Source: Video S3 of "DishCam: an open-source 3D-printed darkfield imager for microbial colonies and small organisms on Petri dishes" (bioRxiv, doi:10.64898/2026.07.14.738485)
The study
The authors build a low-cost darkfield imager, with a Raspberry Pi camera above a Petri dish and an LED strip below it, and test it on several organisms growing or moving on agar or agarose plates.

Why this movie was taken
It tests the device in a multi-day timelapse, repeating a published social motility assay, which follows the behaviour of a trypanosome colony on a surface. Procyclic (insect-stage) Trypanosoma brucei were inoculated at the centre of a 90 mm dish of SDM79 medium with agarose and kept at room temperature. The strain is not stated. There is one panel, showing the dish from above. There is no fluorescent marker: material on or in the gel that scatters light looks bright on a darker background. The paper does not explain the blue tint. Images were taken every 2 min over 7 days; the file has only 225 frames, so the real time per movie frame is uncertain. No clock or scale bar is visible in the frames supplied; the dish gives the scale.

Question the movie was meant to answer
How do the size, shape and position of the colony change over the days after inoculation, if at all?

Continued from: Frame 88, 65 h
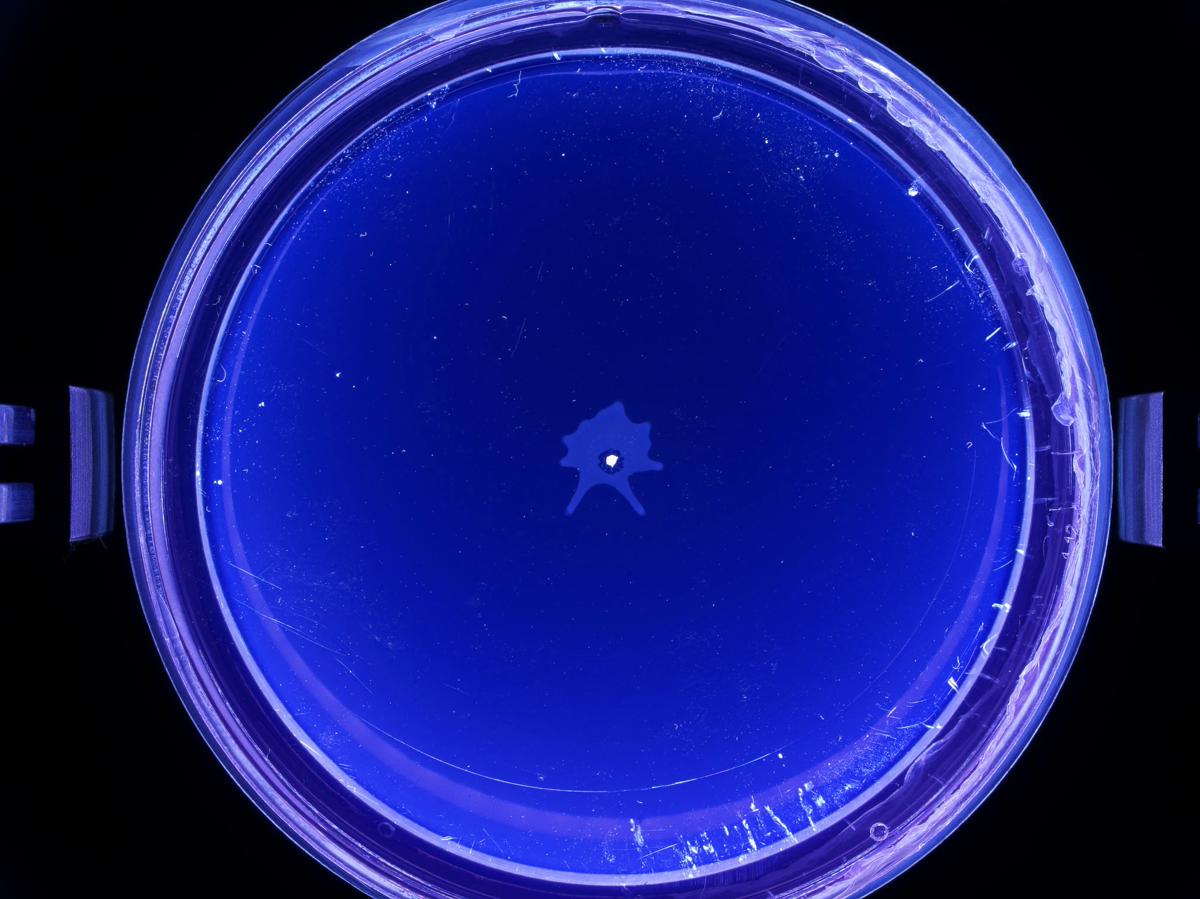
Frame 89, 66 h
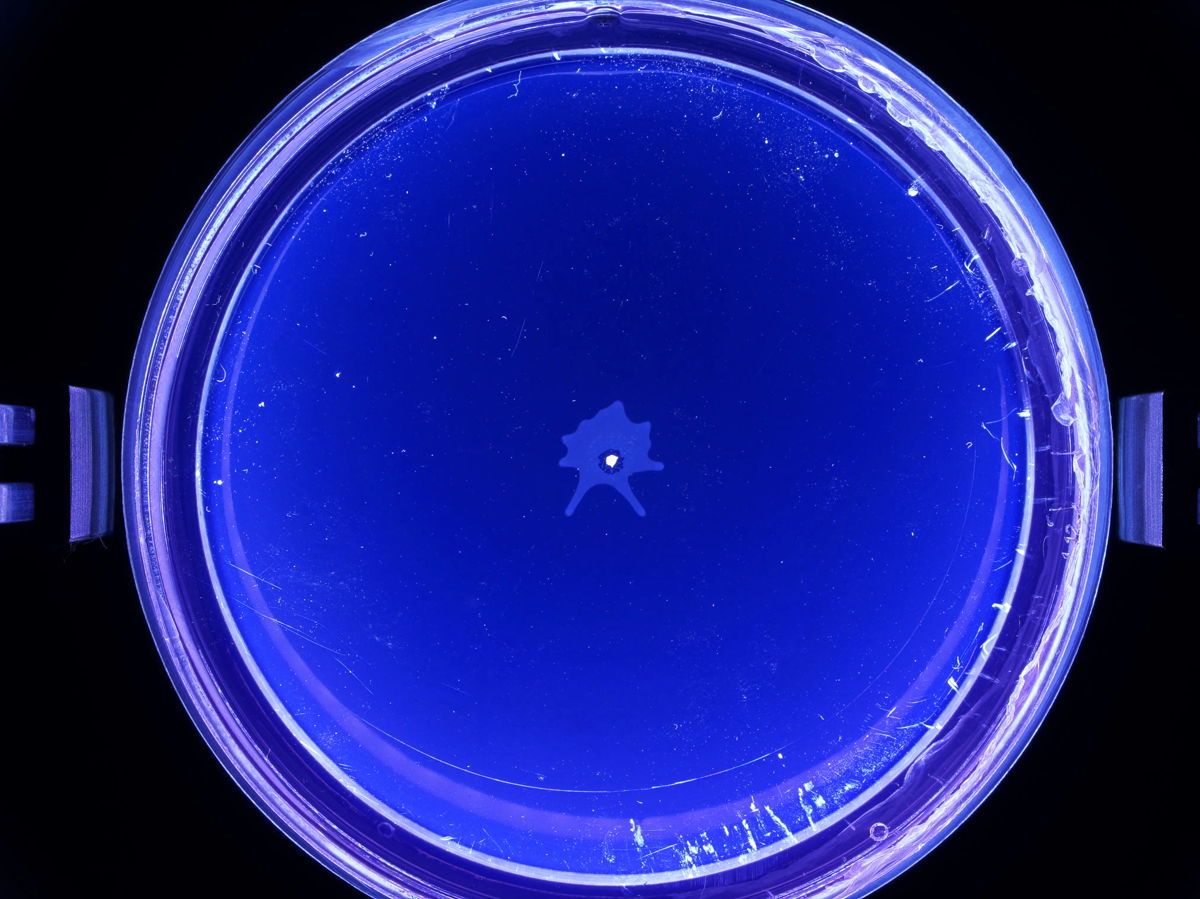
The trypanosome colony keeps its star shape, and any advance over this hour is at the limit of measurement. The two arm tips move out by about 0.1 mm at most, which is what their earlier pace of roughly 0.14 mm per hour predicts, so there is no sign that they are stalling or speeding up. The shorter points and the concave stretches between them stay essentially in place, and no new point or branch appears.

This fits a front set by slow, colony-scale processes, probably cell supply, fluid spreading and the build-up of acid in the gel, none of which would reshape the colony within an hour, well short of a procyclic cell cycle. The gel and colony both look slightly brighter, but the change extends across the dish, so it more likely reflects lighting or exposure than a rise in cell density. The interval does not separate pH-guided movement from fluid fingering.

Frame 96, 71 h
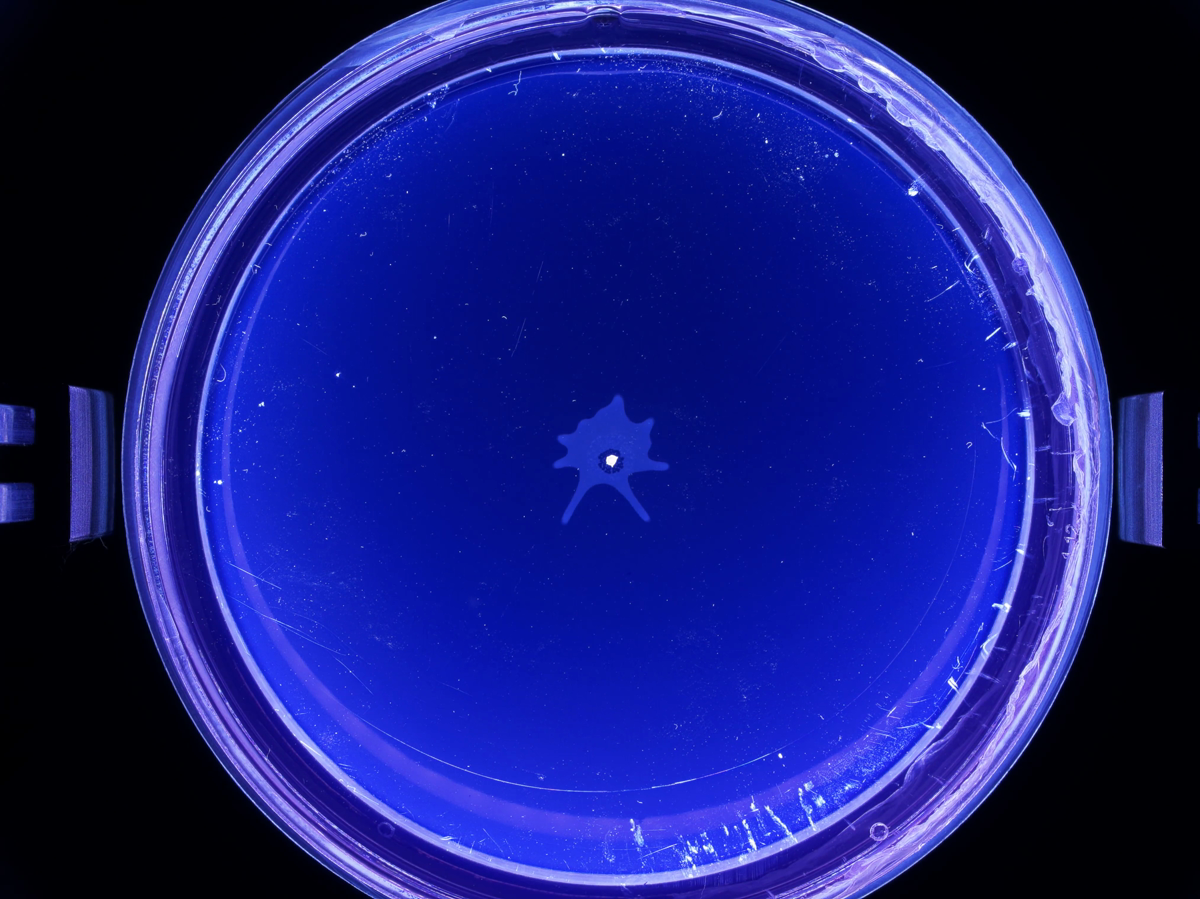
The trypanosome colony is drawing out most of its points into short arms, completing the star that began forming by 65 h. Over about 5 h, the two leading arms lengthen by roughly 0.6–0.8 mm. The right-flank, upper and left-flank points gain about 0.4–0.5 mm, while the edge between the leading arms barely moves.

The leading arms have kept a near-constant pace of 0.1–0.15 mm per hour since about 57 h. If tip speed followed total cell number, division should make it accelerate, whereas passive spreading of a fixed volume of fluid should slow. The steady pace therefore suggests a self-sustaining zone near each tip, where cells probably swim and divide in fresh medium and are replenished from behind. Fluid drawn from the gel could also sustain it, so active migration is favoured but not proven.

Neighbouring arms remain separate, as mutual avoidance of acidified gel would predict. The whole dish has dimmed again, which supports lighting as the cause of the 66 h brightening.

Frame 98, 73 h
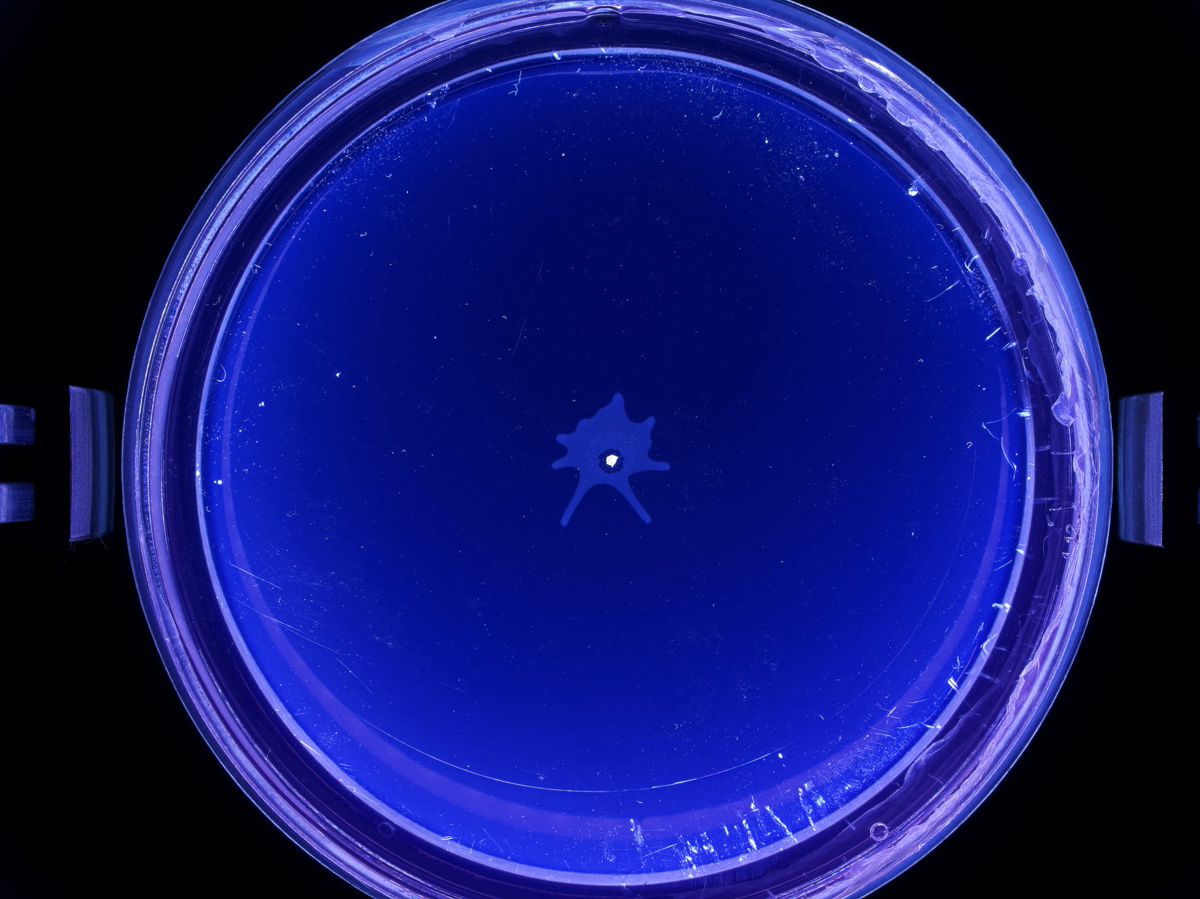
The trypanosome colony keeps extending its star at the established pace. Over about 2 h the two leading arm tips advance by roughly 0.2–0.3 mm, while the right-flank and upper arms gain about 0.2 mm, close to the measurement limit. The edge between the leading arms stays put, and no arm branches, merges or retreats. Cells and fluid are therefore probably still reaching the tips, with the colony's acid discouraging advance into the gaps, though fluid fingering remains possible. The colony stands out more only because the gel around it has darkened with the lighting, so this is no evidence of denser cells.

In other work, early procyclic forms project like this while late procyclic forms do not, and strains that cannot follow pH gradients colonise tsetse tissues poorly. The sustained arms would fit an early, pH-responsive population, but the frames cannot identify the cells' stage.

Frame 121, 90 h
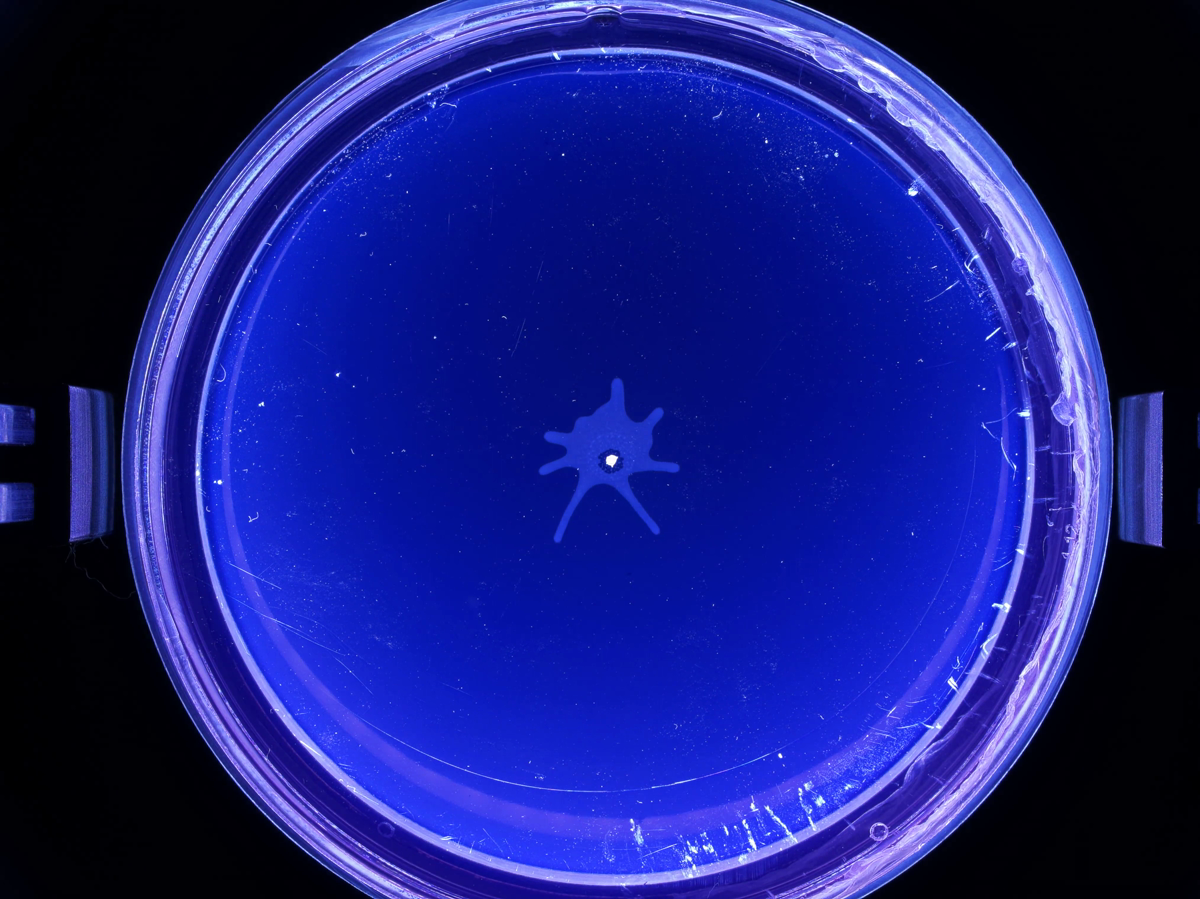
The trypanosome colony keeps advancing by its arms, but all of them slow down together and then partly recover. Over 17 h the two leading tips gain about 1.6 and 1.2 mm and the five shorter arms roughly 0.8 to 1.4 mm each. Between about 77 and 83 h, long and short arms alike advance at only about half to two-thirds of their 65–71 h pace, before quickening again by 90 h. Seven arms are now distinct. Its margins between arms barely move, and no arm branches, fuses or retreats.

The near-constant pace I stressed at 71 h therefore did not last. Because the short arms slow along with the long ones, poor resupply of the longest arms is an unlikely cause. A plate-wide condition, such as a cooler room, drier gel or a pause in division, probably slowed division, swimming or wetting everywhere; a recovery within hours fits a passing change such as temperature better than spent nutrients. Uneven timing of the images could look similar.

The arms still point away from one another, as expected if cells avoid acidified gel, though fluid fingering could do the same. The dish-wide brightening, like that at 66 h, is lighting rather than denser cells.

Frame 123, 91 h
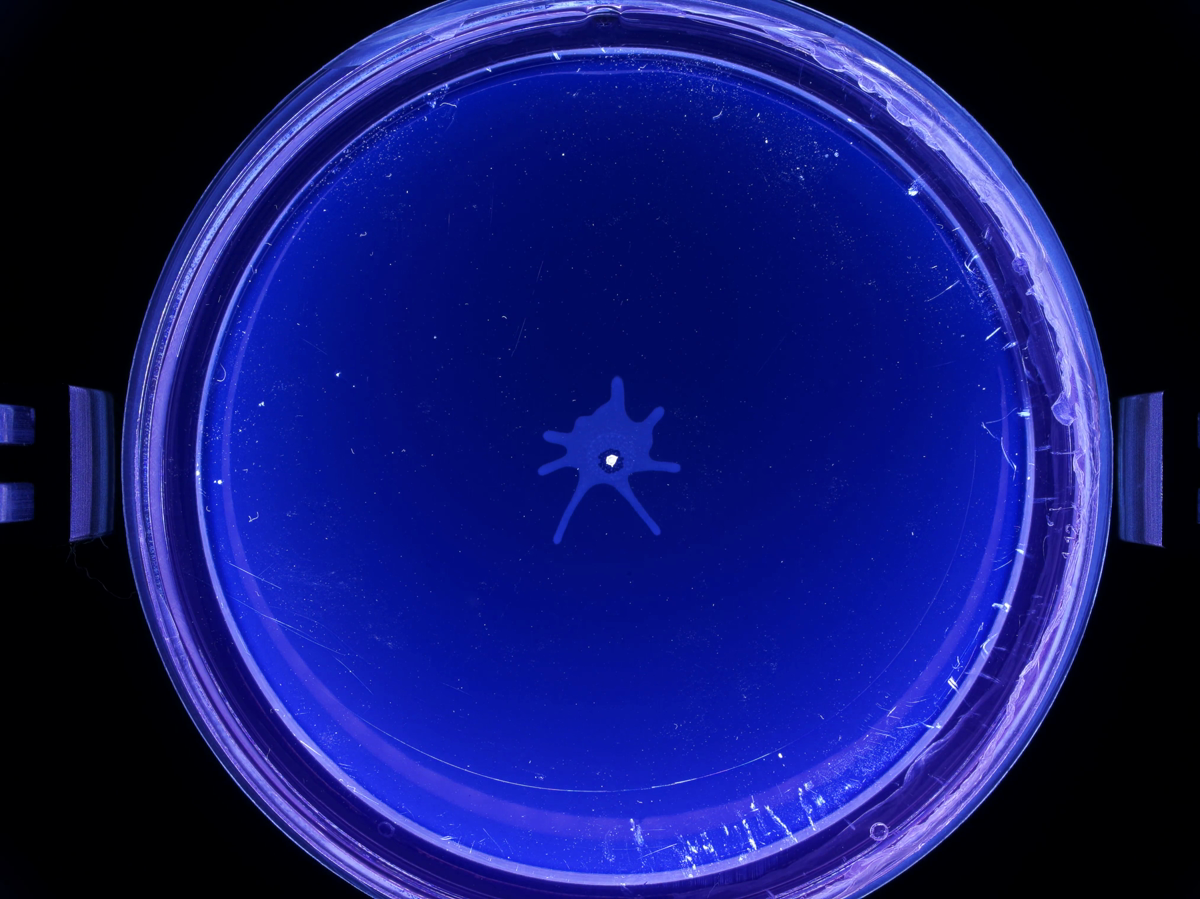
The trypanosome colony holds its seven-armed star, and any advance over this hour is at the limit of measurement. All seven tips gain about 0.1 mm or less, with no arm clearly ahead, and the margins between arms stay in place. That is close to the pace regained by 90 h, so this interval shows neither a further change nor a stall.

No arm fades, retreats or pinches off from the body, so the arms probably still hold a continuous film of cells and fluid, although scattering cannot show whether those cells are swimming or dividing. One hour is too short to say what lay behind the shared slowdown before 90 h. The gel has dimmed across the dish, which is again lighting rather than a change in the cells.

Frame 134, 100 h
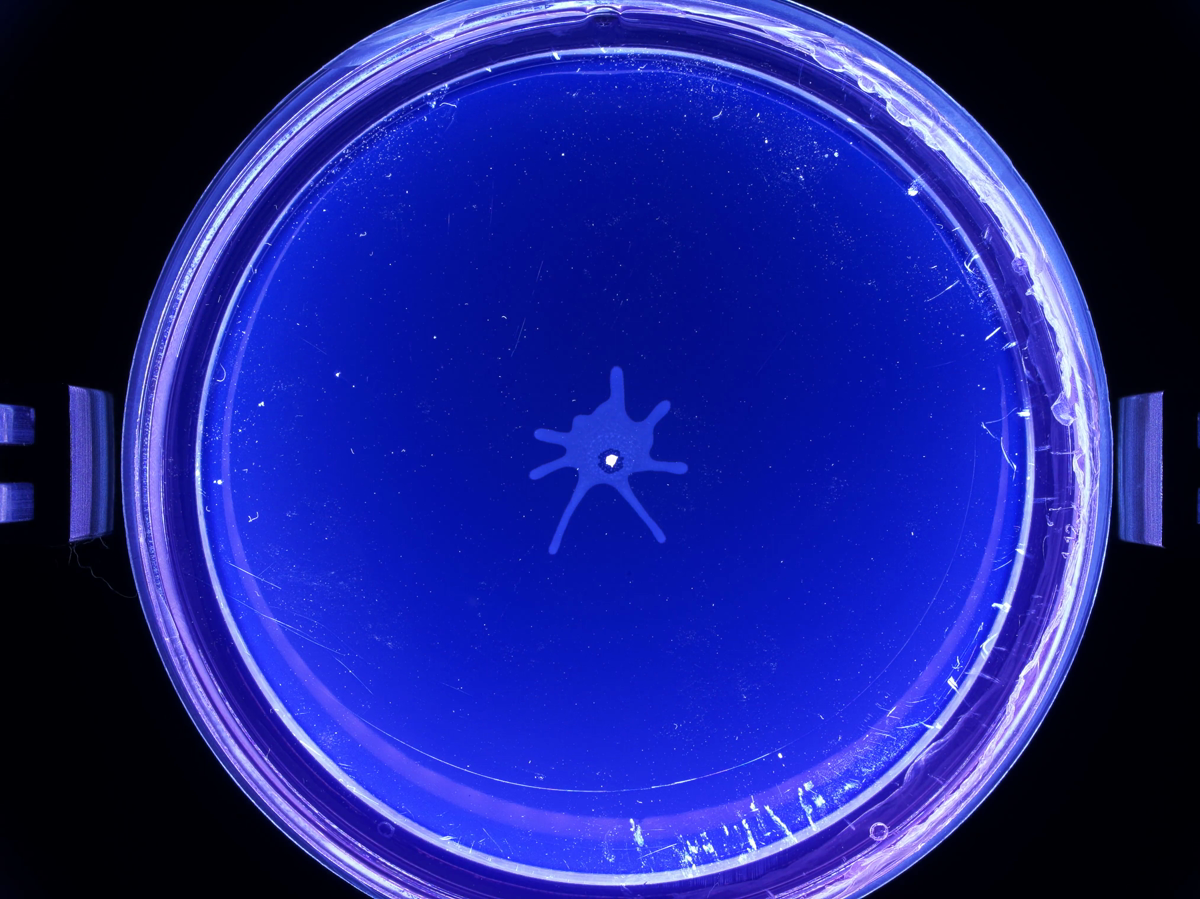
The trypanosome colony keeps lengthening all seven arms, now at nearly equal rates. Over about 9 h the tips gain roughly 0.7–1.0 mm, or 0.08–0.12 mm per hour, so the whole front has recovered from its slowdown at about 80 h. The two leading arms, now about twice as long as most of the others, advance as fast as the short ones, which again argues against supply from the body setting the pace. A condition shared by the whole plate, such as temperature, nutrients or wetting, or division within each arm, could more easily set a common pace.

The arm sides and the margins between arms barely move, so spread remains confined to the tips. The two left-flank tips also separate further, from about 3.5 to 4.1 mm. Cells steering away from gel acidified by their neighbours would probably do this, though fluid fingering could too. The dish-wide brightening is again lighting, not denser cells.

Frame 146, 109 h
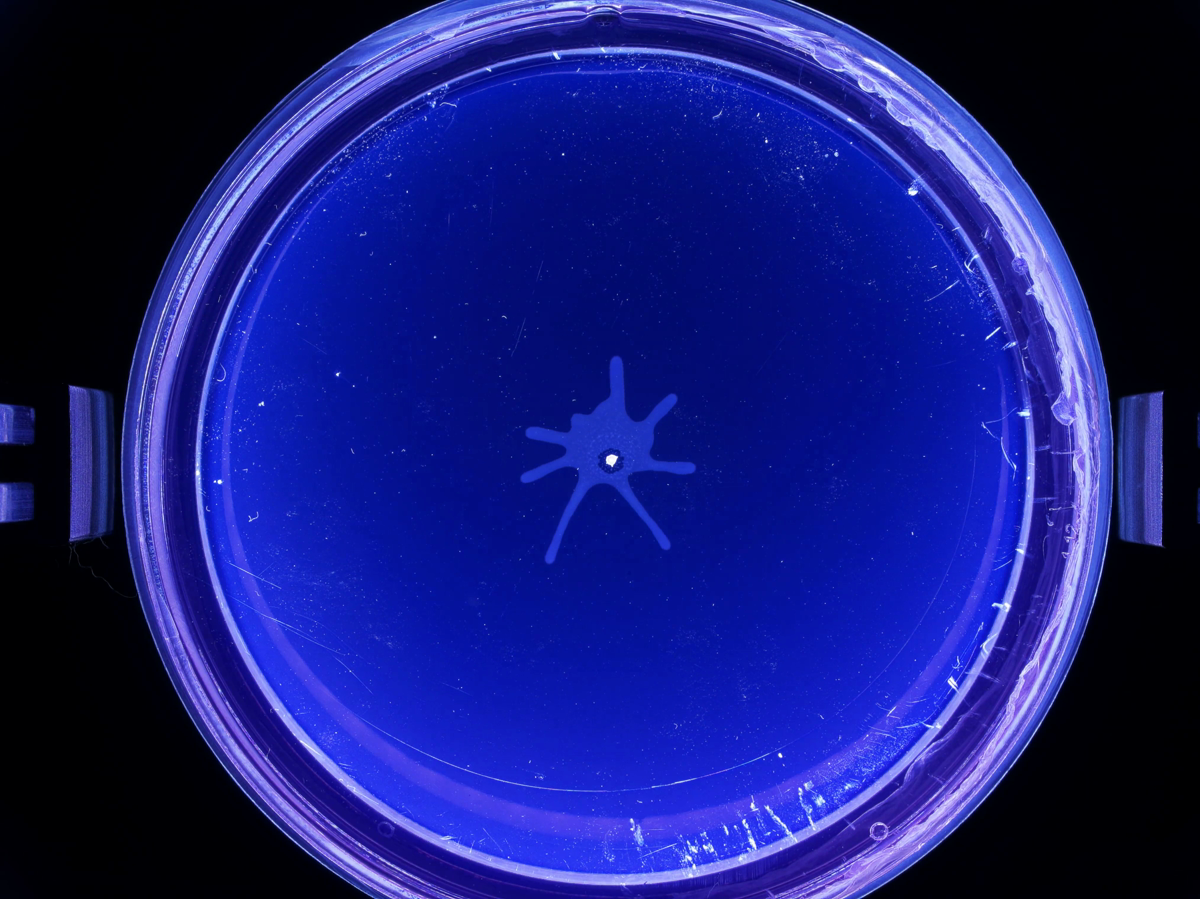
The trypanosome colony keeps lengthening all seven arms at a steady pace. Over about 9 h the tips gain roughly 0.7–0.9 mm (0.08–0.10 mm per hour), without an obvious surge or pause, and the right-flank arm nearly matches the others. The star spans about 20 mm from upper to lower tips. This continued match between long and short arms supports a limit shared across the plate, or growth and supply local to each arm, over depletion of a common central pool.

The central body does not visibly shrink while the arms extend, so the colony probably adds cells by division and draws fluid from the gel, although scattering cannot measure either. Fine grains are becoming more distinct in the oldest film around the inoculation site, perhaps clumping cells or early drying. The blunt shoulder between the upper and left-flank arms stays a stub, gaining only about 0.25 mm. Its cells may be held back by acid from both neighbours, though the fluid edge there could also be slow to wet the gel. The left-flank tips still diverge, which does not separate pH-guided movement from fluid fingering.

